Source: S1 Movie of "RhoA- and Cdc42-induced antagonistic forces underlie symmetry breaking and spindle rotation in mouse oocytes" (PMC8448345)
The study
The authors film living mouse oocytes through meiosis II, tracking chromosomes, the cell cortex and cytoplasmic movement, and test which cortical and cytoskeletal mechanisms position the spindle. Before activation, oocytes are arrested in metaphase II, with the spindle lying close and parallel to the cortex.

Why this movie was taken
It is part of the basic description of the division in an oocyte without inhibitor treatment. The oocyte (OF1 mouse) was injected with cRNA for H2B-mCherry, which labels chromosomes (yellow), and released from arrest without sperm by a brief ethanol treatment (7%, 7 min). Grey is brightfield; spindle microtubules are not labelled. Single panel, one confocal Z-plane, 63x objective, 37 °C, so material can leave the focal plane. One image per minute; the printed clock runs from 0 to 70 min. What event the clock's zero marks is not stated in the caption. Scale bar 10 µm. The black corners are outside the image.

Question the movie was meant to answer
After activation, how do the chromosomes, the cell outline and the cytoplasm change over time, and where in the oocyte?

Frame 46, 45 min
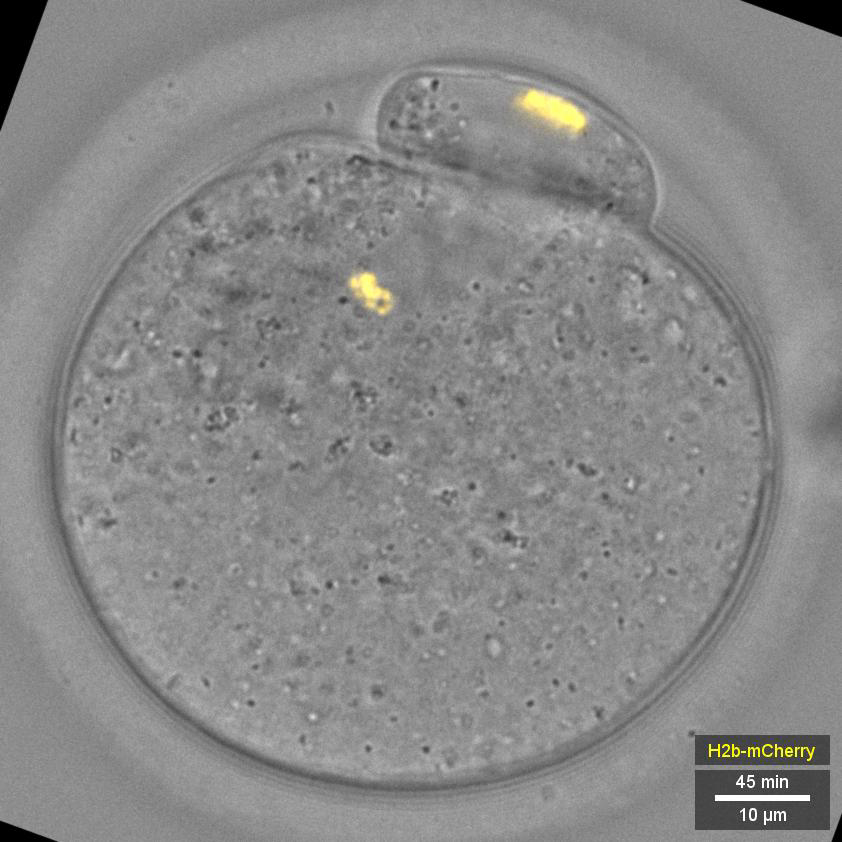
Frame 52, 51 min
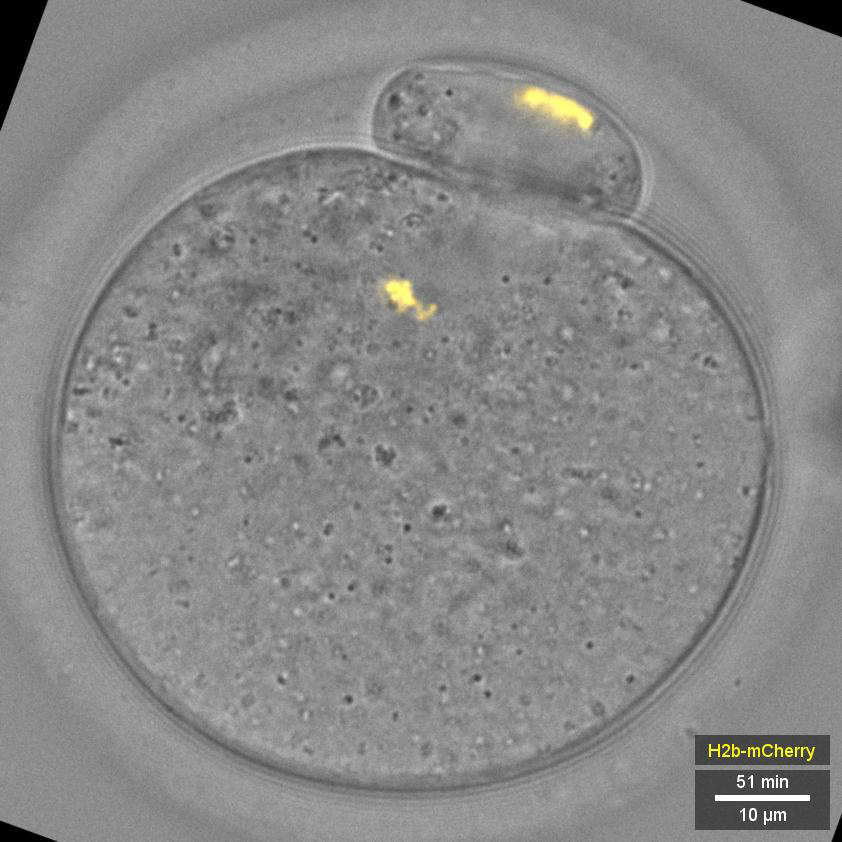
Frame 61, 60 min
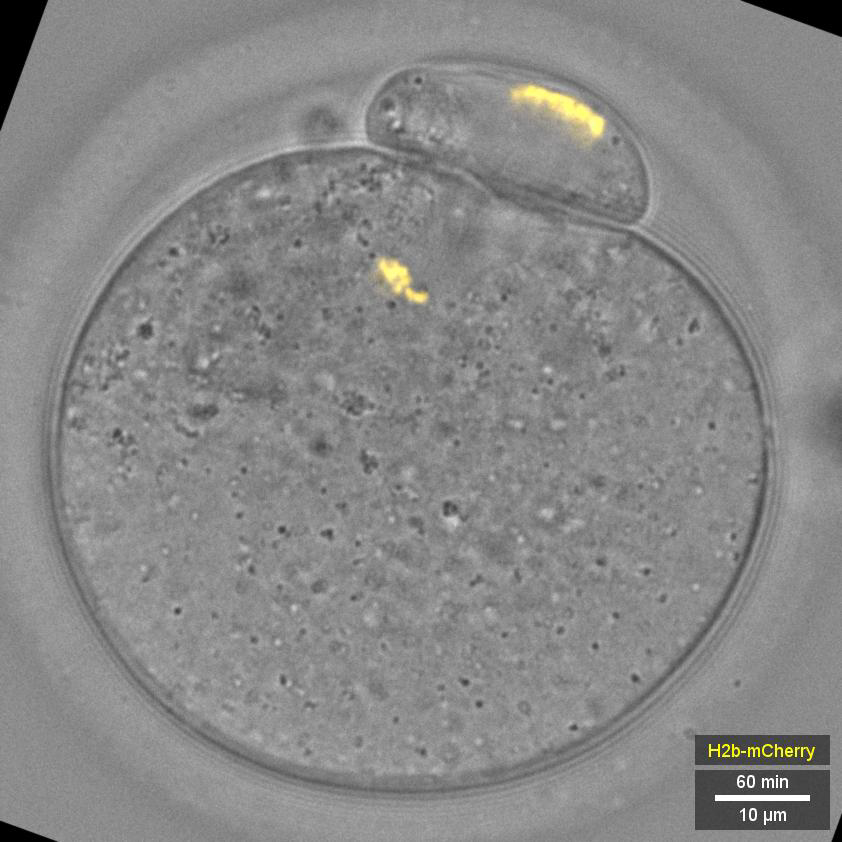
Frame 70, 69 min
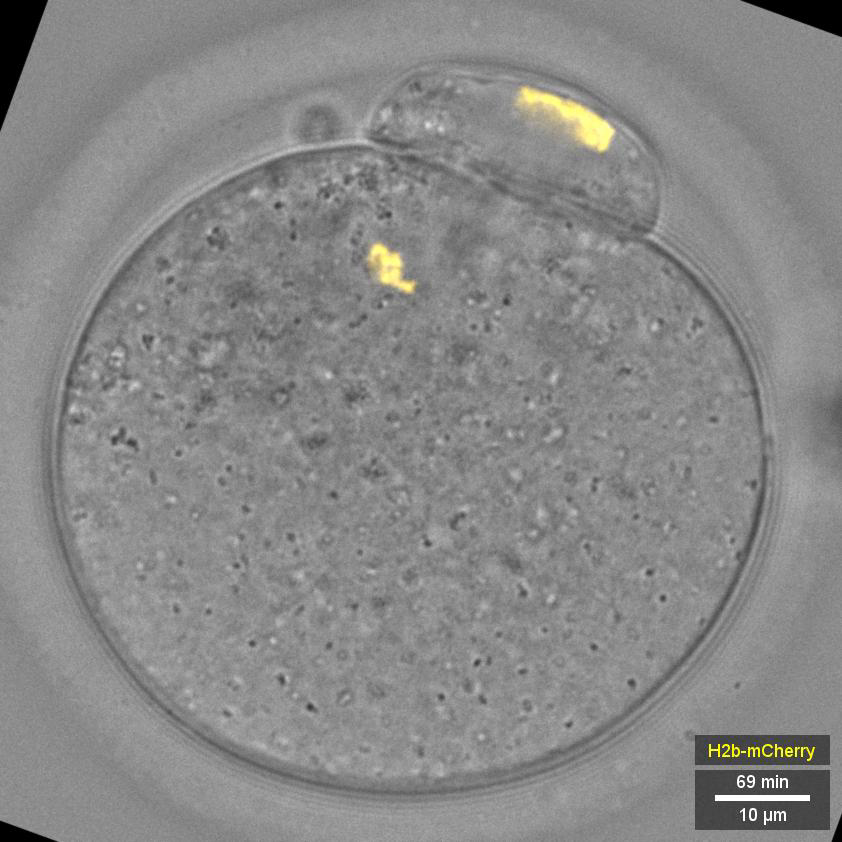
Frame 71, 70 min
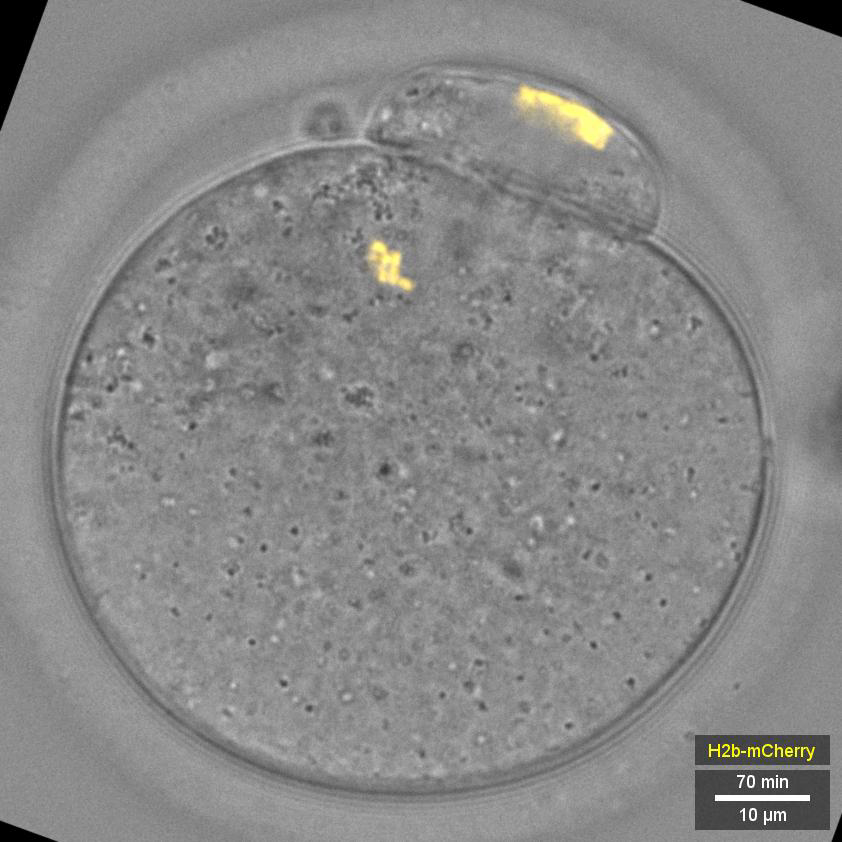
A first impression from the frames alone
A roughly 5 µm round body appears outside the egg where the rival dome collapsed. Seen: a bright haze appears at this end of the polar body at about 56 min. By 58 min it reads as a blurred, dark-rimmed sphere of about 5 µm (my estimate from the scale bar) with no H2B-mCherry signal. It stays until 70 min and the notes do not mention it. The switch from bright to dark contrast suggests it is crossing focus. Inference: it could be a fragment or bleb shed from the collapsing dome or the cleft edge, a bleb from the polar body, or a pre-existing first-polar-body remnant or debris drifting into the plane. The first option would mean that resorption of the losing dome is not fully conservative and sheds membrane or cytoplasm.

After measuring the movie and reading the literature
Small round body appears beside new polar body
In one mouse egg, about ten minutes after the losing bulge flattened, a 4 µm round body came into view at the new polar body's edge and stayed; where it came from cannot be settled from one focal plane, and nothing seen ties it to the lost bulge.

The test that would settle this, neighbouring focal planes before the body appears, cannot be run: the recording is a single plane. What follows is one body in one egg.

As the egg finishes its second meiotic division, one of two bulges becomes the second polar body and the other sinks back. The first reader noticed a round body outside the egg, beside the polar body and above the sunken bulge, and asked whether the losing bulge had shed it.

The body is real. The space it later occupies is flat in frames 47-55 and disturbed from frame 57 to the end. It is about 4 µm wide in 14 of 14 frames from 58, with no splice or stage jump. S3 and S4 show it too, but are the same egg.

Its path gives little support to the bulge. It is a haze at the polar-body edge in frame 57, sharp with a dark granule in 58, and 2.3 µm nearer the old bulge in 59; then it only jitters. A bright patch in frame 56 suggests it began over or under the polar body, but granules there change by as much, so that step is weak. The bulge had flattened about ten minutes earlier, with no visible neck. Shedding out of plane is not excluded.

Two explanations lead. A fragment already out of plane may have moved in (about 0.45), though no earlier trace was found. Or the polar-body tip or closing cleft may have blebbed it (about 0.35). For the latter, 1 of 1 independent brightfield control has a vesicular cluster at the same polar-body end, and 2 of 2 Cdc42-inhibited eggs with little or no bulge have blebby material near the furrow, all judged by eye. Against it, none of three other eggs shows a free sphere, and two of those lack brightfield. A slow 18% rise in apparent area fits either growth or defocus.

The paper's text does not mention the body in the passages searched. Its Fig 1A 60 min panel, matched by eye to frame 57, has the closure arrow on the bright haze; that haze may be the body and not the cleft.

Fragments in the perivitelline space, some from second polar bodies, are known from embryos. I rate this a real, ordinary object of uncertain source, with low interest.

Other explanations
(1) New bleb or fragment from the polar-body tip or closing cleft, formed out of plane; about 0.35. For: it enters at the polar-body edge; it appears near ring closure (S1 Fig); vesicular cluster at the same end in 1 of 1 S10 control; the confinement could be a tether; the 18% area rise could be growth. Against: no neck seen; free sphere in 0 of 3 other oocytes; the S10 cluster is not one sphere and was not shown not to be a first-polar-body remnant.
(2) Shed by the collapsing dome; about 0.1. For: general location; out-of-plane shedding cannot be excluded. Against: collapse is over by about 45-49 min and the space in plane is flat in frames 47-55; the body moves from the polar-body edge toward the former dome site; the dome outline sinks without a visible neck; 2 of 2 Cdc42T17N oocytes with little or no dome still have blebby material at the furrow site.
(3) Bubble, droplet or other debris; about 0.08. Against: granule inside, confined in the perivitelline space.
(4) Imaging artefact; about 0.02. Against: a check.

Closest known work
Nearest opened: PMC8836137 (by search terms), a review of human embryo fragmentation. Same: membrane-bound cytoplasm in the perivitelline space, some of it traced to second-polar-body DNA. Differs: human embryos, later stage, no dome. What is left as new is only the time and place of one such body in one activated mouse egg.
PMC8448345 (source, opened by passages and figures): same oocyte, haze printed without comment.
PMC3179692 (by search terms): mouse second polar body extrusion, cap protrusion and invagination; no shedding in the passages returned.
PMC10654508 (by search terms): mouse meiotic midbody remnants, meiosis I to metaphase II; size not established by me.
PMC7813684 (abstract only): fragments in the perivitelline space of bovine blastocysts. PMC7760350 (abstract only): midbody remnant tethering polar bodies in ascidians.

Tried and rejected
Stage jump, splice or repeat: no jump. H2B absence as proof of no DNA: overlay is zero in cytoplasm too. First blob track before frame 57 locked onto background shading; discarded and redone after registration. First crops missed the body, replaced in a check. S3/S4 as replicates: same oocyte; S4 frames 1 and 70 correlate 0.99 with main frames 2 and 71, while mid-movie frames correlate only about 0.5 because of overlaid arrows, and S3 was matched by eye. Frame 56 patch as stand-alone proof of a start inside the polar body: not accepted, see observation. Polar-body volume loss: too small to detect in one plane, not attempted. S6, S7 and S11 not examined, five-movie limit.

